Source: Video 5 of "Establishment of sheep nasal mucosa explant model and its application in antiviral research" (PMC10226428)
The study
The authors cut 8 mm discs of nasal mucosa from 6-month-old lambs, mainly from the inferior nasal concha, culture them on transwell filters at an air-liquid interface with the mucosal surface facing up, and use these explants to study a virus (pseudorabies virus) and nasal bacteria.

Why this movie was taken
It is part of the check on the condition of the cultured explants. At different culture times an explant was folded so that the ciliated surface faced outward, and the folded position was filmed by ordinary light microscopy. There is no stain or fluorescent marker, and no infection or bacterial treatment is described for these recordings. Single panel, 150 frames. The file has no specific caption and the frames shown have no label, clock or scale bar, so the culture day of this clip (the paper samples 6 h to 11 days), the frame interval and the scale are not known.

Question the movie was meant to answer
Is there ciliary movement along the folded edge of the explant at this culture time, and if so, where and how does it look?

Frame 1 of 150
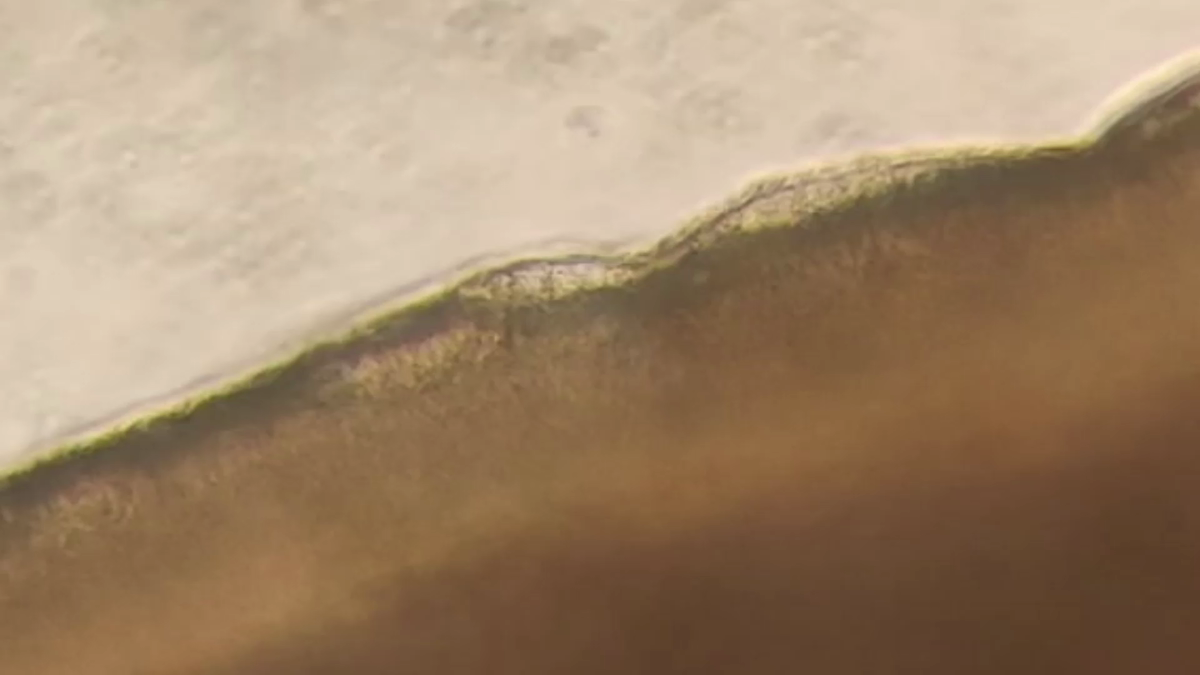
The folded explant puts its respiratory epithelium on the outside, so the surface that lined the lamb's nasal cavity now faces the surrounding fluid in profile. In nasal respiratory mucosa generally, ciliated cells each carry many motile cilia, in which dynein arms slide microtubule doublets to bend the shaft. Neighbouring cilia beat slightly out of phase, and the resulting waves move mucus supplied by goblet cells and submucosal glands, carrying trapped microbes away. Beating needs ATP, intact cells and a thin watery layer around the cilia, so it is a direct readout of whether the cultured surface still works; the clip asks whether any survives along this fold.

The tissue keeps a continuous border here, with no open tear in view. Behind it the mucosa is too thick to pass much light, so only the rim can be read. A thin, slightly ragged fringe follows much of the edge, where a ciliary layer would lie, though mucus or edge refraction could contribute. Mid-fold, a fine outer line bows away over paler, translucent pockets, possibly a mucus film, a surface wrinkle or loosened epithelium. Individual cilia are not resolved, and one still frame cannot show beating; that needs flicker confined to the rim in later frames.

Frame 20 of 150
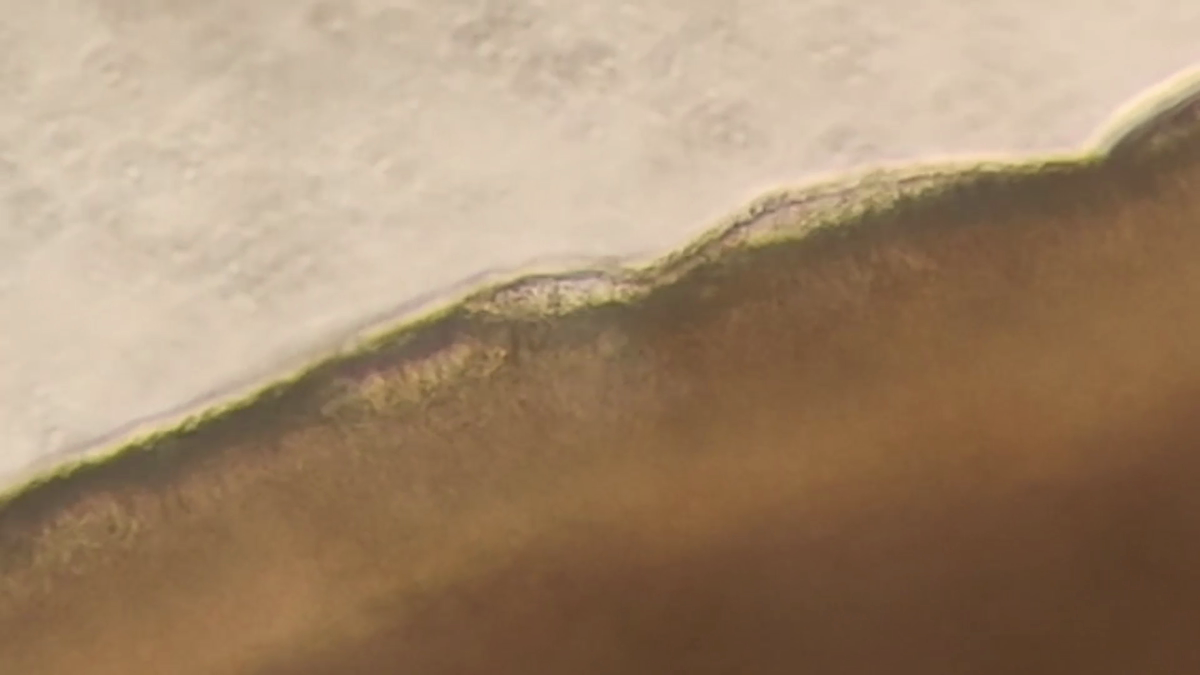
The ciliated border is beating, most probably. Along the straight stretch and again along the outer edge of the second bulge, short oblique streaks swing to a different pattern within about two frames and partly return, far more strongly than the tissue and debris change once drift is removed. A fast, local reversal of this kind is what ciliary strokes sampled a few times per cycle would produce; one steady focus change would not. Strokes of single cilia are not resolved. The smooth outer line over the first bulge shows little of this rhythm, so beating is patchy along the fold.

The whole explant also shifts slightly, together with the settled debris, so that movement is drift of the preparation or camera and not tissue contraction. One dark speck off the mid-fold behaves differently: it travels toward the notched end and draws closer to the second bulge, with a paler clump moving the same way farther out, past debris that stays put. Cilia-driven flow could carry them, but so could currents left by handling.

The outer line and pale pockets keep their shape, which argues for attached structures rather than free mucus being swept away.

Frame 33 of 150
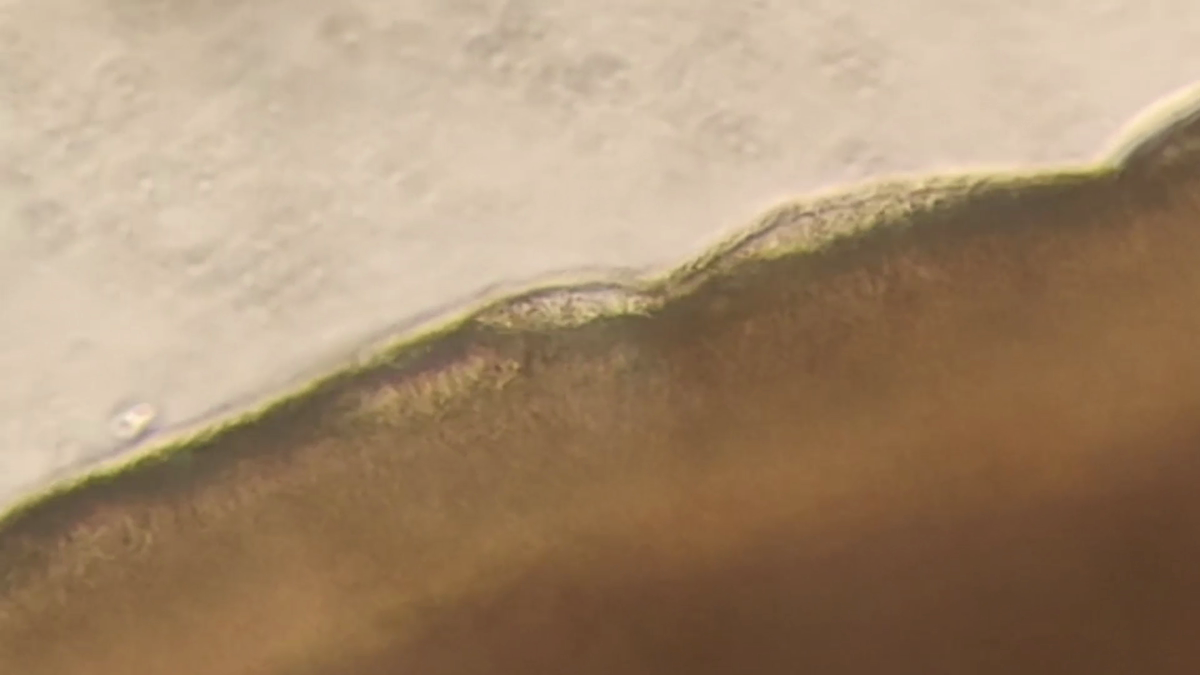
The ciliated border now appears to be carrying material along its surface, which strengthens the case that its cilia are still beating. A small rounded body, perhaps a shed epithelial cell or a clump of mucus, comes into view close against the fringe at the end away from the notch. It then travels along the fold toward the notch at a nearly even pace, about half its own length per frame, lifting slightly from the surface. This is the same heading as the earlier speck. Its outline changes as it goes, so it is probably tumbling, as a body would in flow that is faster near beating cilia, though a focus change could look similar.

The surrounding fluid is moving too: a small dark speck several body lengths off the surface, and fainter blurred material much farther out, drift in the same direction late in the interval, while the settled debris only shares the small drift of the preparation. A general current is therefore present, and the body's travel alone does not prove ciliary transport. A detached ciliated cell propelling itself is also possible.

The fringe beneath keeps changing its fine streaks while the deeper tissue holds its texture.

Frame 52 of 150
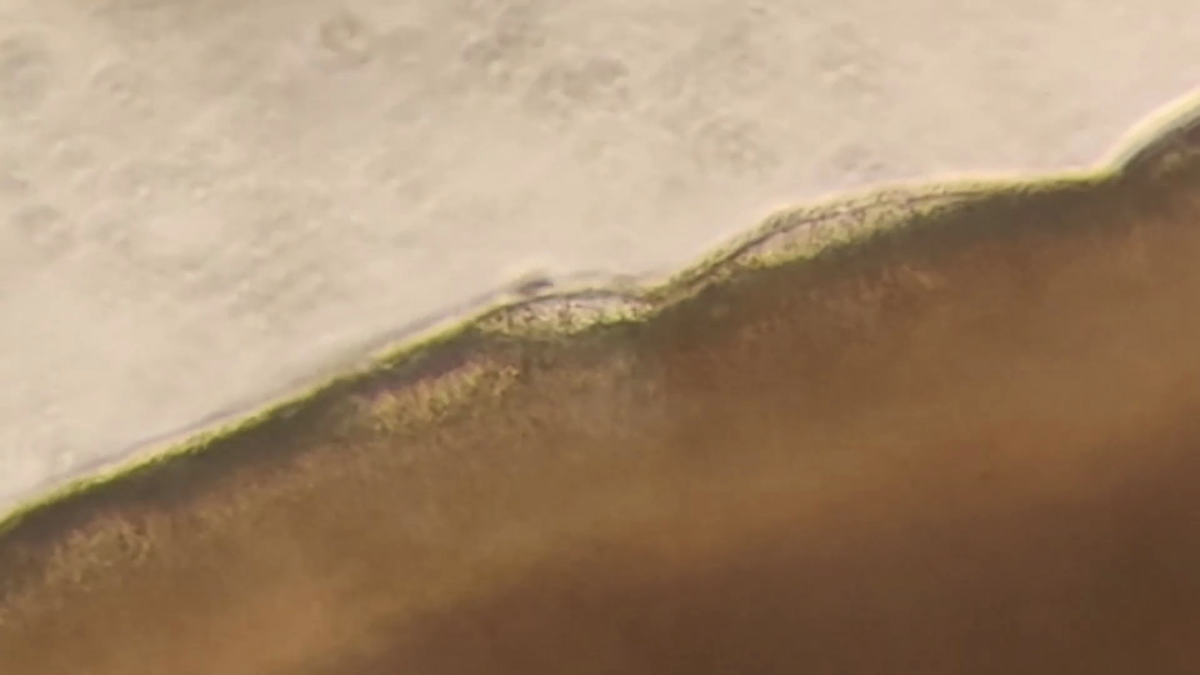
The ciliated border keeps moving material toward the notch, most likely through flow driven by cilia beating beneath it. The travelling body resolves into two rounded lobes, so it is probably a pair of shed cells or a small clump. It covers nearly equal distances in every frame, whereas faint bodies far out in the fluid move the same way at little more than half its average speed and unevenly. While those distant bodies stall for about two frames, the two-lobed body continues without a pause. A simple current sliding past a still wall would be slowest beside it, so steady, faster travel next to the fringe favours a ciliary drive; bodies at different depths could still differ for other reasons.

Its path also bends with the tissue: it runs a little off the straight stretch, then levels out and meets the outer line at the mid-fold bulge, as any flow along a wall can do. The lobes change orientation, which supports tumbling, and they turn from bright to dark, probably by crossing the focal plane.

The body shows no sign of sticking, and the bulge keeps its shape. The fringe still changes its fine streaks, but individual strokes remain unresolved.

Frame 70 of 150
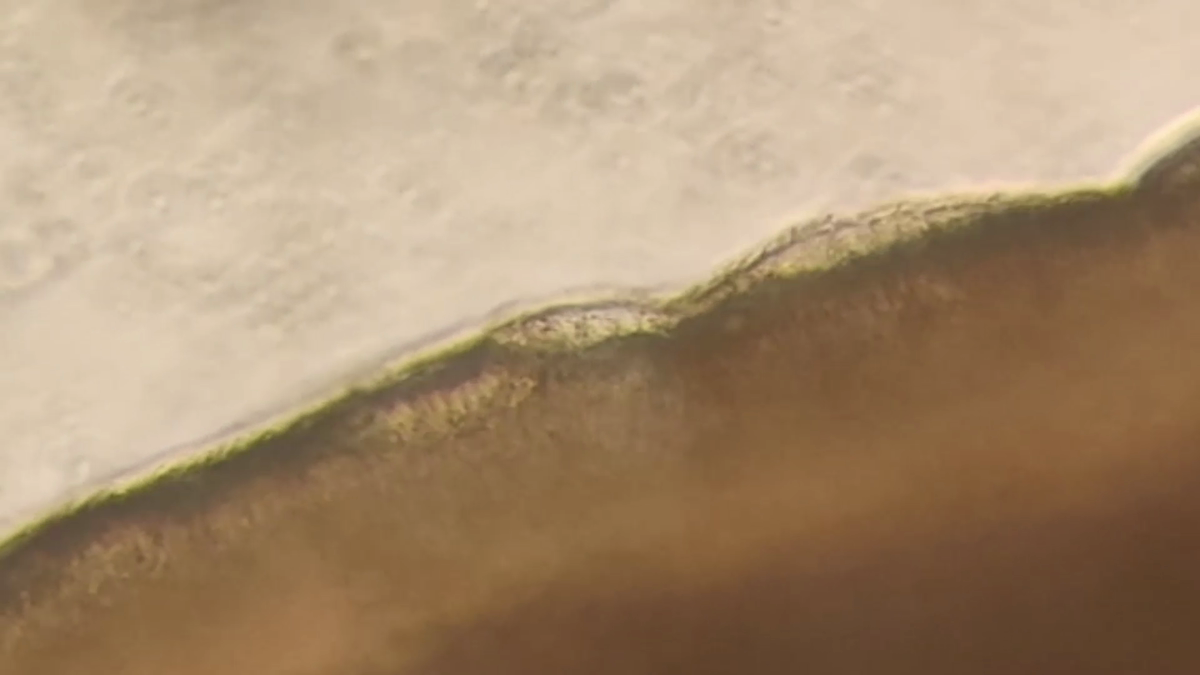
The ciliary border is active on the second bulge as well as the straight stretch. Outside the second bulge's dark outline stands a row of short oblique projections, which keep changing lean and spacing while the outline holds its place; this looks like a ciliary fringe on raised epithelium and fits a mucus film poorly. Along the straight stretch, fine oblique streaks keep sharpening, shifting and fading in the same way after the passing body has gone by, so the movement does not depend on that body. Single strokes remain unresolved.

The two-lobed body crosses the first bulge, lifts off at the dip between the bulges and turns pale and blurred. Its steps shorten to about two-thirds there, over the stretch where the outer line shows little beating. This is what weaker ciliary drive would do, though distance from the wall, the dip itself or motion in depth could explain it. A faint blurred shape, probably the same body, then passes close along the flank of the second bulge toward its crest. It has probably left the focal plane; nothing shows it sticking or being engulfed.

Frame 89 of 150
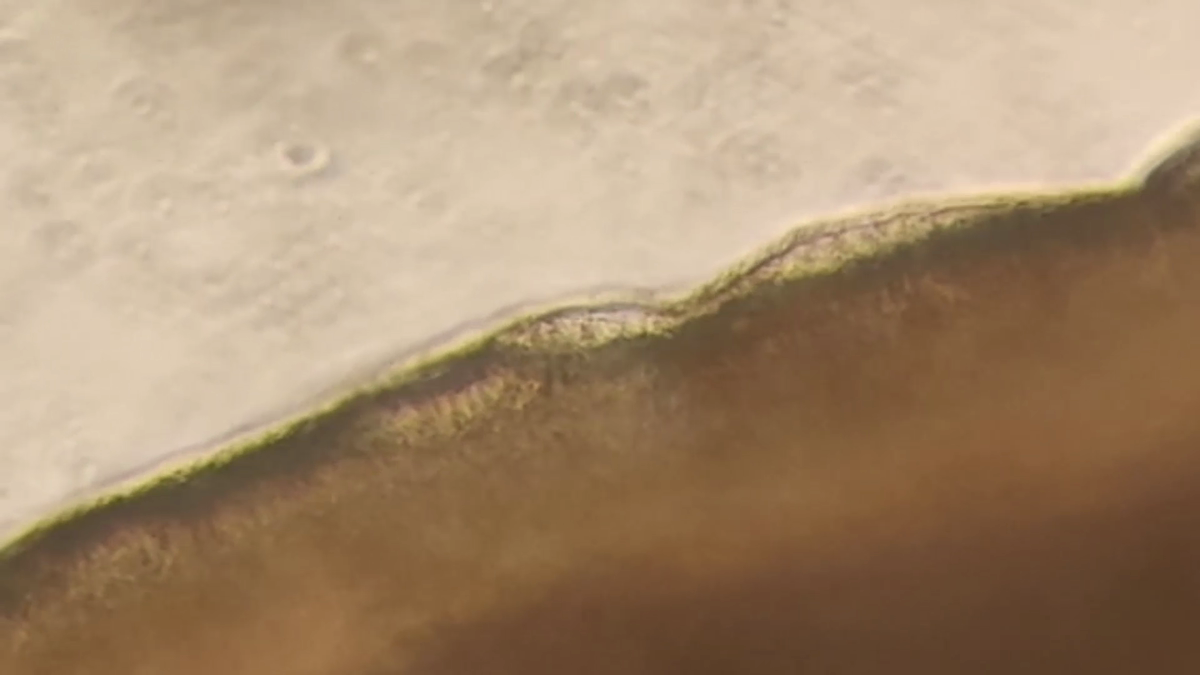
The fluid is moving toward the notch well beyond the ciliary layer, so transport here is not confined to the surface. A ring-shaped body, probably a shed cell, enters from the end away from the notch. It travels almost parallel to the straight stretch, several of its own widths off the tissue, and sharpens as it comes into focus. Its steps are uneven: it nearly stops for a few frames mid-way and then resumes.

Meanwhile a blurred body, probably the earlier two-lobed one, moves close along the second bulge to the notch at about one and a half times the ring's average pace. Beating cilia can set up flow that weakens outward in this way because viscosity drags outer fluid along; a bulk current would normally be slowed beside the wall, although the two bodies may lie at different depths. Nearby debris stays put and is probably settled, so its stillness says little about flow in this plane.

The fringe remains the more direct evidence, with streaks still rearranging above steady tissue along the straight stretch and the second bulge alike. The second bulge's edge looks smoother in some frames and broken in others, as a beating fringe would.

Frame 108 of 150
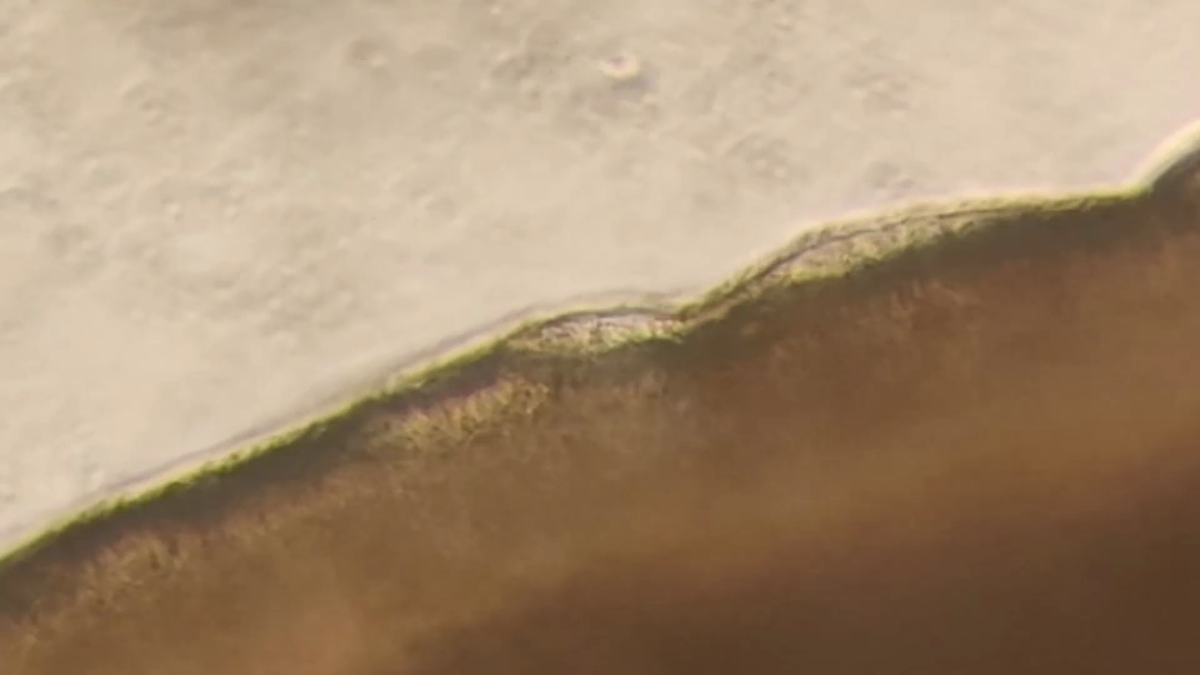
The fluid out from the epithelium is still flowing toward the notch, and this flow does not follow every contour of the surface. The ring-shaped body keeps its heading past the first bulge and the dip, on a nearly straight path at roughly the same distance from the fold. Its steps vary, but it does not fade to a stop. Flow driven by cilia would smooth out over small bumps farther from the surface, but a bulk current would look the same, so this path does not separate them. The body changes from a ring to a brighter, blurred arc, probably by tilting or moving in depth.

The ciliary border gives the better evidence. Along the straight stretch, short dark oblique flecks keep rearranging and stand out more sharply late in the interval, while the tissue beneath keeps its mottling. Focus may add to the sharpness, so this is continued beating rather than a demonstrated increase. Both bulges keep their shape, consistent with attached structures.

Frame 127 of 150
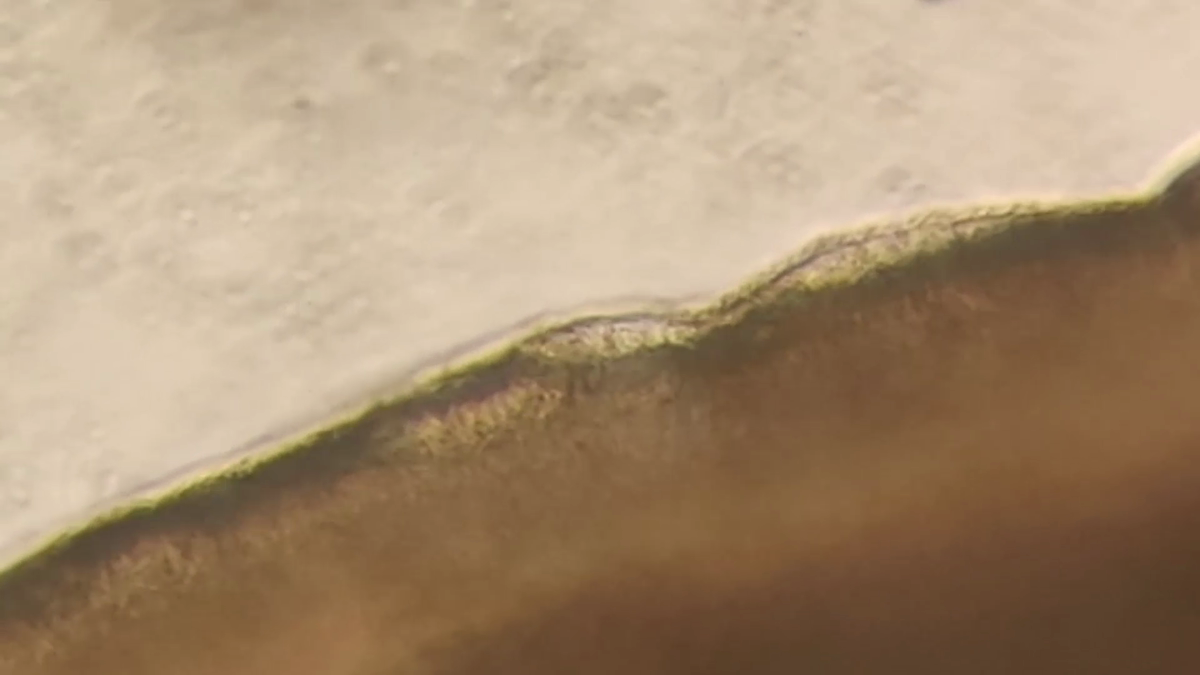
The fluid far from the epithelium is being pushed back and forth on top of its drift toward the notch. The ring-shaped body jumps backward by more than its own width just after the interval opens, springs forward again, slips back once more, and then leaves the field on its old heading. A small dark speck still farther from the epithelium slips back and surges forward at the same moments. Two separated bodies reversing together means the outer fluid moves as a whole, probably sloshing after slight jolts to the dish. Uneven frame timing alone could change step length, but it could not reverse direction. The distant stream is therefore poor evidence about the cilia. It does not exclude a ciliary drive close to the surface, where no body is passing now.

The fringe does not follow these surges. Along the straight stretch and the second bulge its oblique flecks keep swinging to a new pattern and partly back within a few frames, including while the ring is moving backward or hardly advancing, and the tissue beneath keeps its mottling. Passive bending in the current would reverse with the fluid, so this supports active beating, although strokes are unresolved. The bulges hold their shape.

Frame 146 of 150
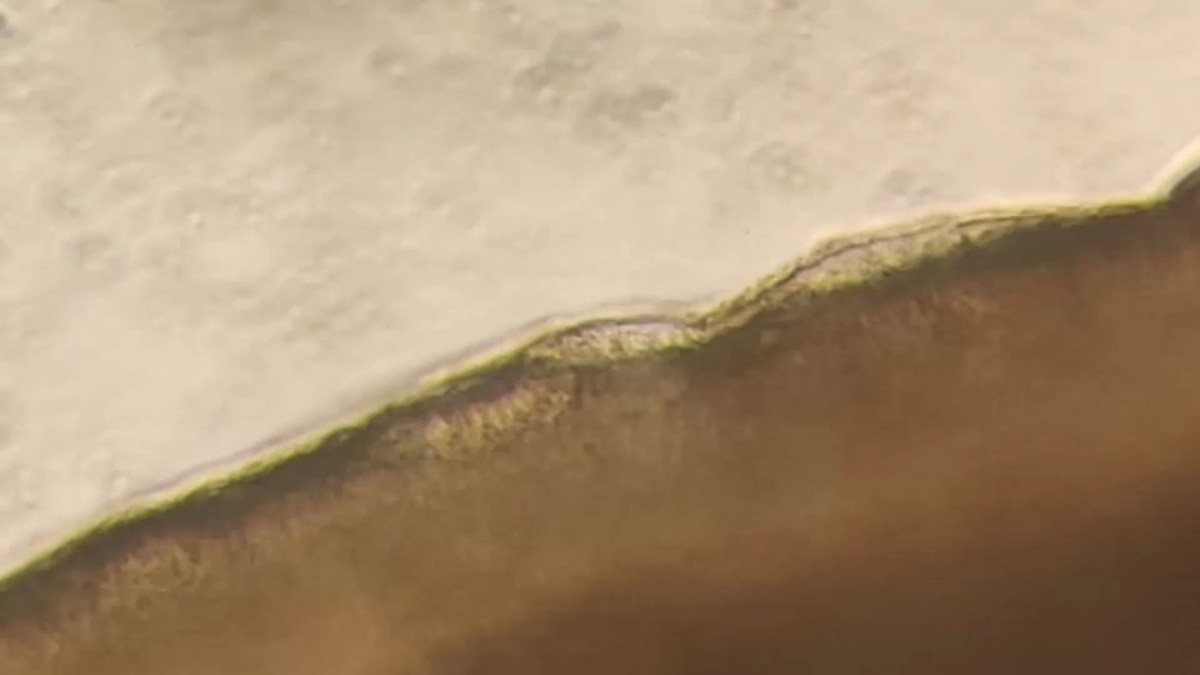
The ciliated border keeps beating to the end of the interval, as far as this view can show. Along the straight stretch, its fringe changes from short oblique flecks to a smoother band, and the flecks return at different positions by the end; the softer spell coincides with a darker picture and may be focus or exposure rather than slower cilia. On the second bulge the row of oblique projections also keeps changing lean while the dark outline beneath stays fixed. The tissue behind both keeps its pattern and shares only a small drift of the preparation. Individual strokes remain unresolved.

The far fluid still moves toward the notch in surges: the dark speck stands almost still for a few frames, jumps ahead, and continues on its former heading until it fades at the border of the field shortly before the end. This again fits a disturbed bulk current, with any ciliary share unknown.

Both bulges remain attached, and the border shows no new tear or obvious shedding. The surface therefore seems to retain ciliary activity on the straight stretch and the second bulge, with the first bulge's smooth line uncertain, but effective mucus clearance is not demonstrated.

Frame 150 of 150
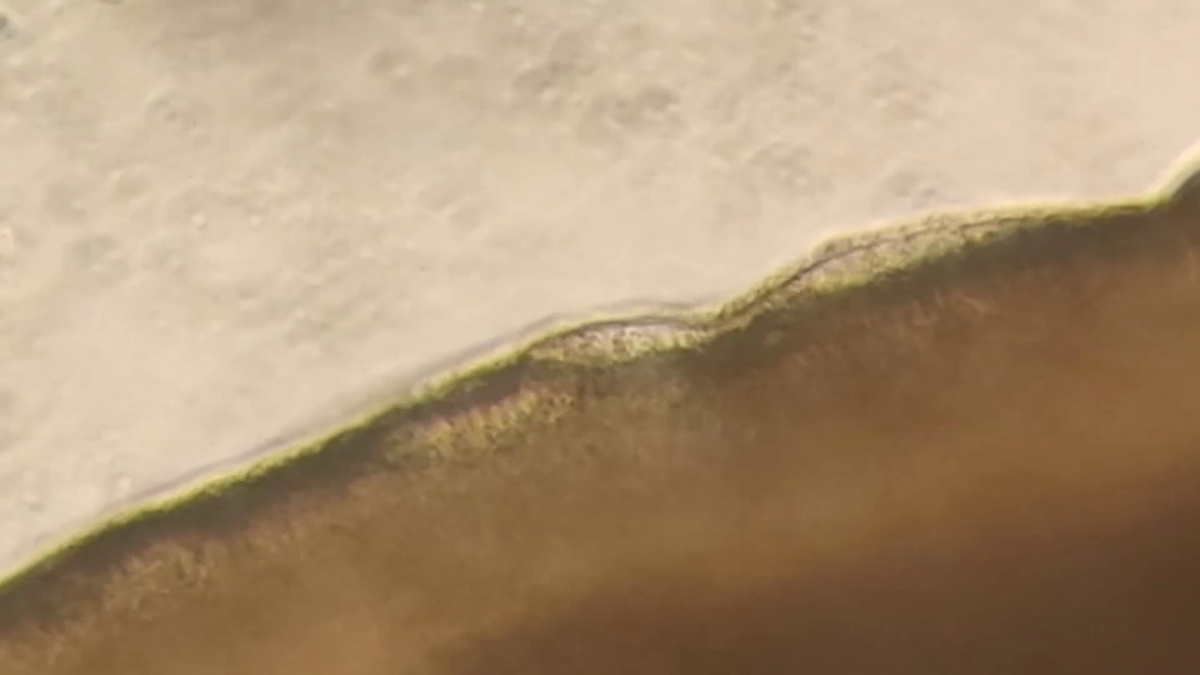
The epithelium still carries beating cilia as the clip ends, most probably, and the second bulge is part of that active surface. Over these few frames the fringe outside its dark outline switches between a nearly continuous edge and a row of short oblique marks, then back and forth again, while the outline and the pale streaks in the tissue just beneath hold their positions. A change that fast and reversible suits cilia caught at different phases of their stroke better than a steady focus drift, so it favours raised ciliated epithelium over a passive mucus film. Video compression also alters the deeper tissue in patches, so it could contribute.

Next to the first bulge, the fringe of the straight stretch becomes more ragged and paler in the last two frames, again without resolvable strokes. The border remains continuous, with no visible shedding. Together this supports surviving ciliary activity, while too few frames remain here to judge rhythm or coordination, and mucus transport is unmeasured.

